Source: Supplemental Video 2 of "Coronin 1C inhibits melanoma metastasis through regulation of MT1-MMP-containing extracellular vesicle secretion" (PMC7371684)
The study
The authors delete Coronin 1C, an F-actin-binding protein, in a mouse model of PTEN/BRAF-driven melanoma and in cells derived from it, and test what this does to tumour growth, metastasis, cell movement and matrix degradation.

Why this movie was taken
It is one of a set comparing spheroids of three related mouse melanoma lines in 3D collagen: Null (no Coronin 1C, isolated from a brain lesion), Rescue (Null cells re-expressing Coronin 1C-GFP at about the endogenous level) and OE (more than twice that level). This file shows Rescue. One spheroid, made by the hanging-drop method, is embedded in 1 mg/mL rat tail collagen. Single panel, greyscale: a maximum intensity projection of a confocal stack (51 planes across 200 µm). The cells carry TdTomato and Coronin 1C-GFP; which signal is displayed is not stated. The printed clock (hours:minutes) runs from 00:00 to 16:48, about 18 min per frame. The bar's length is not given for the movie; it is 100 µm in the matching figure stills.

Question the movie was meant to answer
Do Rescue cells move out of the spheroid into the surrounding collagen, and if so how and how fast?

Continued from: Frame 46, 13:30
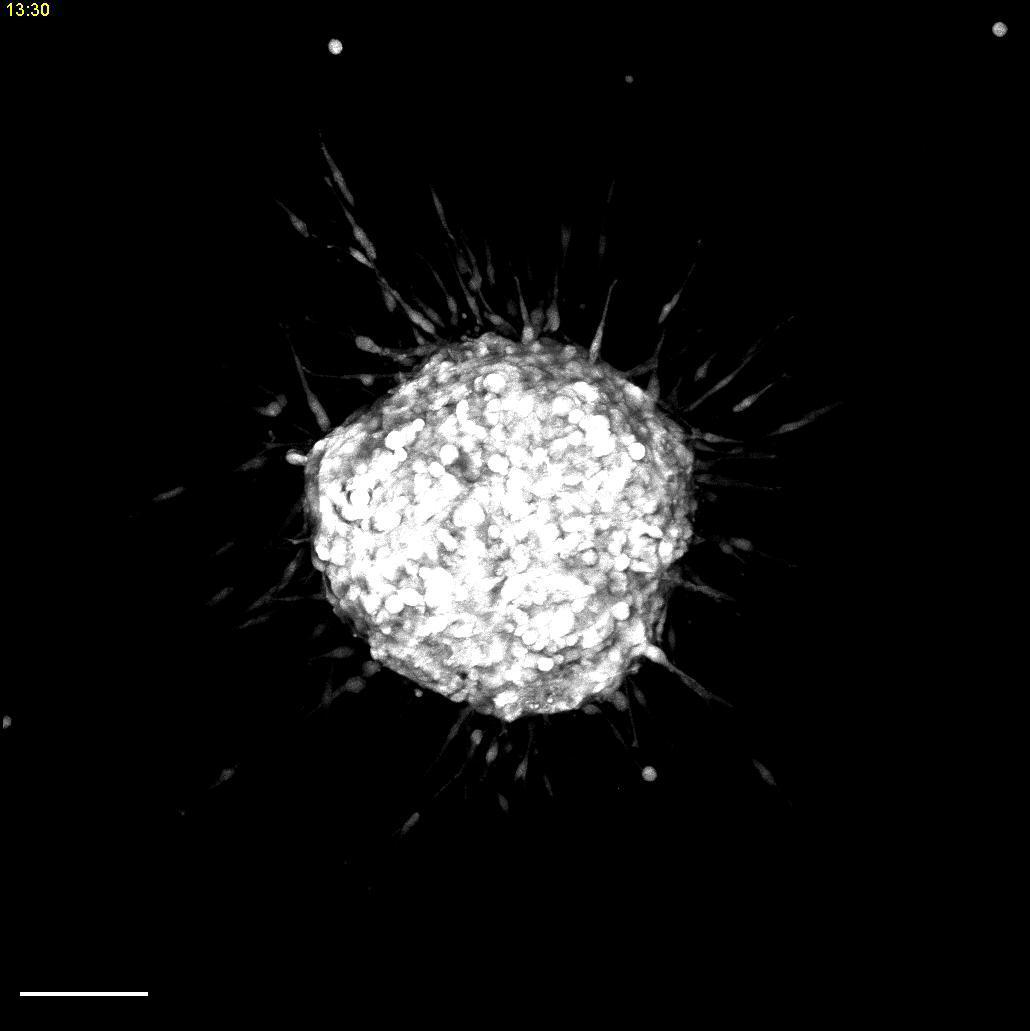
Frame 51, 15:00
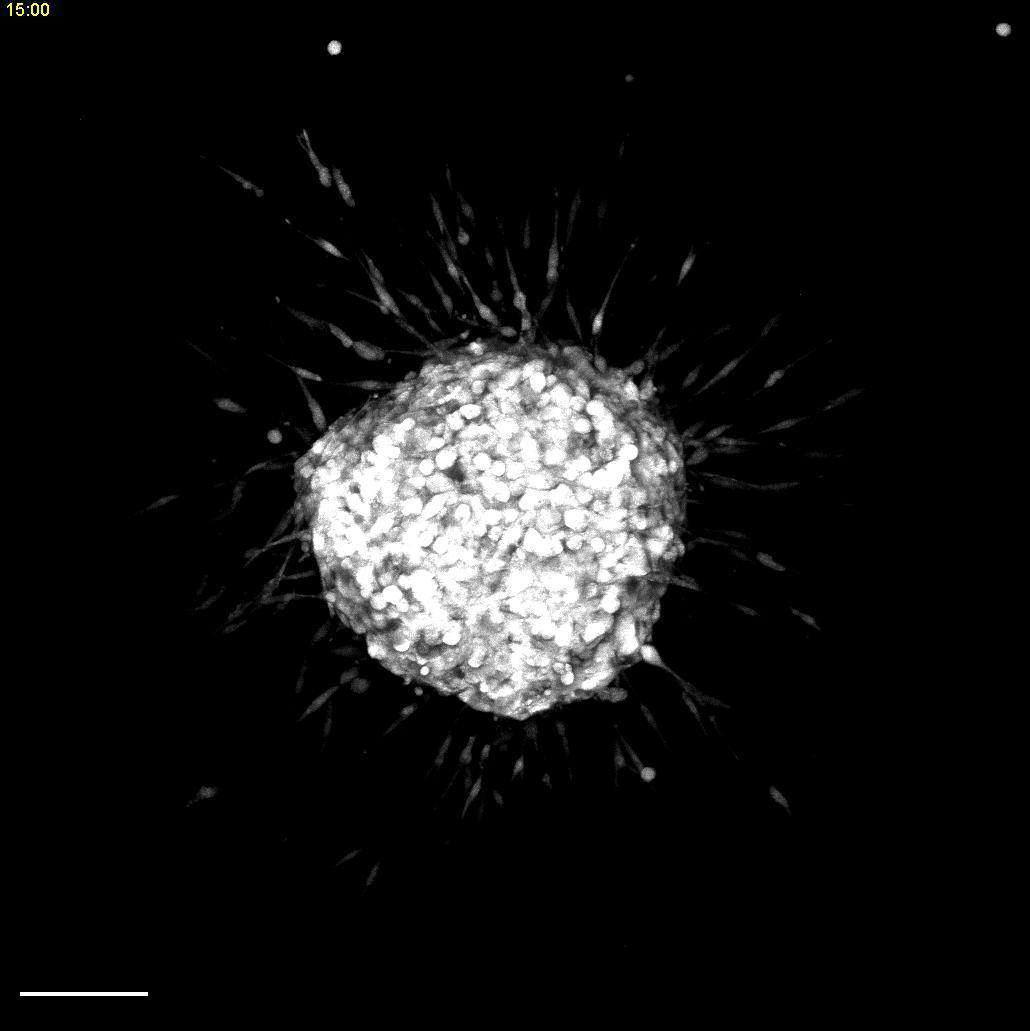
The melanoma cells keep dispersing as individual spindles, and the file behind the first invader has broken up. The first invader has stalled, with no net advance since 13:30, while its follower moved about 55 µm and is overtaking it. The follower's leading process ran alongside the leader from 13:48, the two bodies lay abreast at 14:24, and by 15:00 the follower is slightly ahead, with a gap of about 40 µm behind the pair. Another cell turned off the line. Shared fibres or widened tracks can explain the pursuit, but overtaking and the opening gap argue against a cohesive strand led by one fixed cell.

Other outlying cells travelled at about 15-35 µm/h. Below the spheroid, one spindle opens into a V at 13:48 and becomes two separate spindles by 14:24, after which both stall. They are either daughters or two cells that had overlapped; in 3D collagen, some cancer cells do divide while staying elongated (PMC4872764). At the left margin, a bulging cell vanishes by 14:06 as a round cell appears about 25 µm outside and stays round; it may have left rounded, but nearby cells separating or dividing would look similar.

The spheroid's width is unchanged, and the lower-right knot still holds its processes, so the core stays cohesive while its edge keeps supplying invaders.

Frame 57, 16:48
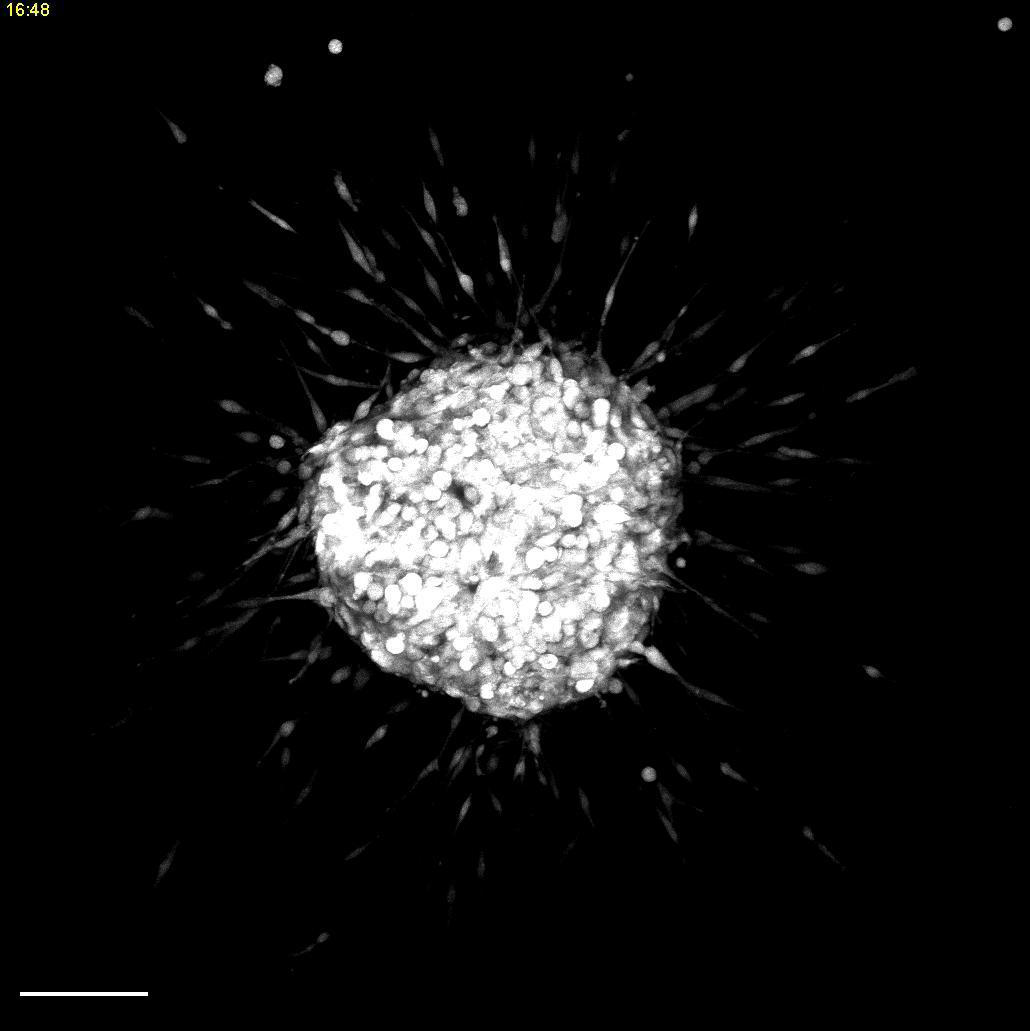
The Rescue cells are still dispersing as separate spindles, and their front is now about 200-250 µm beyond the spheroid. The former follower has left the first invader behind, moving about 90 µm (50 µm/h) with a brief pause near 16:00, while the first invader has hardly moved. The front position therefore changed hands, and their pairing was temporary, which further weakens any lasting cell-cell link. The new front cell's body rounds at 15:54, lengthens again by 16:12, rounds behind a forked process at 16:30 and is a knobbly round cell without processes at 16:48. It may be entering mitosis, but detachment from the fibres, a switch to rounded movement or early death would look the same, and the movie ends before this resolves.

Outlying cells elsewhere travelled at about 20-40 µm/h. Of the two spindles below the spheroid, one resumed after about 15:40 while the other stayed put. At the left flank, a cell bulging from the rim at 16:12 is followed by a round cell just outside at 16:30, probably another rounded exit. Processes at the lower rim and left flank also continue to extend, so recruitment continues, while the core's width falls by 2% at most.

Rescue cells therefore invade mainly as individuals, with mesenchymal-like, stop-and-go movement. What Coronin 1C contributes needs the Null and OE movies.

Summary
The melanoma cells first consolidate their aggregate, then release invaders from its surface. Until about 03:36 they fill the cleft and smooth the edge, probably through adhesion and cortical tension. The first clear extension enters the collagen at 04:30. By 07:12 several sites are active, by 09:18 cells leave around most of the spheroid, and by 13:30 they form a broad radial wave. Each invader typically becomes a spindle with a fine leading process that reaches out and holds while the body catches up. Integrin grip, actin polymerisation and actomyosin pulling would explain this cycle, but none was imaged. Some cells share a line for a time, then separate: the first invader stalls from about 13:30 and its follower overtakes it by 15:00. A few cells instead come out round and stay near the spheroid. By 16:48 the front is about 200-250 µm out and new cells are still leaving. The core stays cohesive and narrows about 13% overall, two-fifths of it by 03:36 and the rest gradually; contraction, cell loss and settling could all contribute.

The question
Yes, clearly: Rescue cells leave the spheroid. The edge is bare at 03:36, invaded at 09:18 and surrounded by separate cells at 13:30 and 16:48. How they move is answered partly. Shape and stop-and-go advance indicate mainly individual, mesenchymal-like invasion, but fibres, adhesions and proteolysis are not shown, and brief contact within files cannot be excluded. Speed is approximate: tracked cells mostly made 15-40 µm/h, with intervals of 50-65 µm/h and pauses. The front averaged roughly 17-20 µm/h after 04:30. These values assume a 100 µm bar and miss movement in depth. In the companion movies, a Null spheroid already has processes in its first frame and is surrounded by far more invaders by 15:00, while an OE spheroid has only short spikes and few spindles near its surface. That order suggests Coronin 1C restrains invasion here, but it rests on one spheroid per line, with different display settings and possibly different starting times.

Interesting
1. Many spheroid-derived cells become spindles, whereas isolated cells already in the gel are mostly round. One below the spheroid ends only about 10 µm from its start; another, far above it, shifts about 60 µm, mostly before 10:00, while staying mostly round. Invasion may need spheroid-aligned collagen or signals from neighbours, or the isolated cells may be damaged. The contrast in shape is clear, its cause uncertain. Embed viable single cells with and without spheroids, adding a death dye and fibre imaging.

2. Cells reuse exit lines: the file at 13:30 and the lower-right process, present there through 16:48. Leaders may align or widen tracks, but a follower can overtake. Some pairs may instead be daughters, because single spindles resolve into two at the lower left (10:30-11:06) and below the spheroid (13:30-14:24), and a body in the file does so by 13:30. Moderate confidence in reuse, low in mechanism or division. Track labelled nuclei with collagen reflection, and inhibit metalloproteinases or contractility separately.

3. The front cell that overtook the first invader rounds into a knobbly cell by 16:48. It could be entering mitosis, losing grip, becoming rounded in its movement or dying. A cell that left at the lower left was round by 09:18 and still round at 13:48, so rounding here need not mean mitosis. The shape change is real, its meaning open. Extend imaging with histone and caspase reporters.

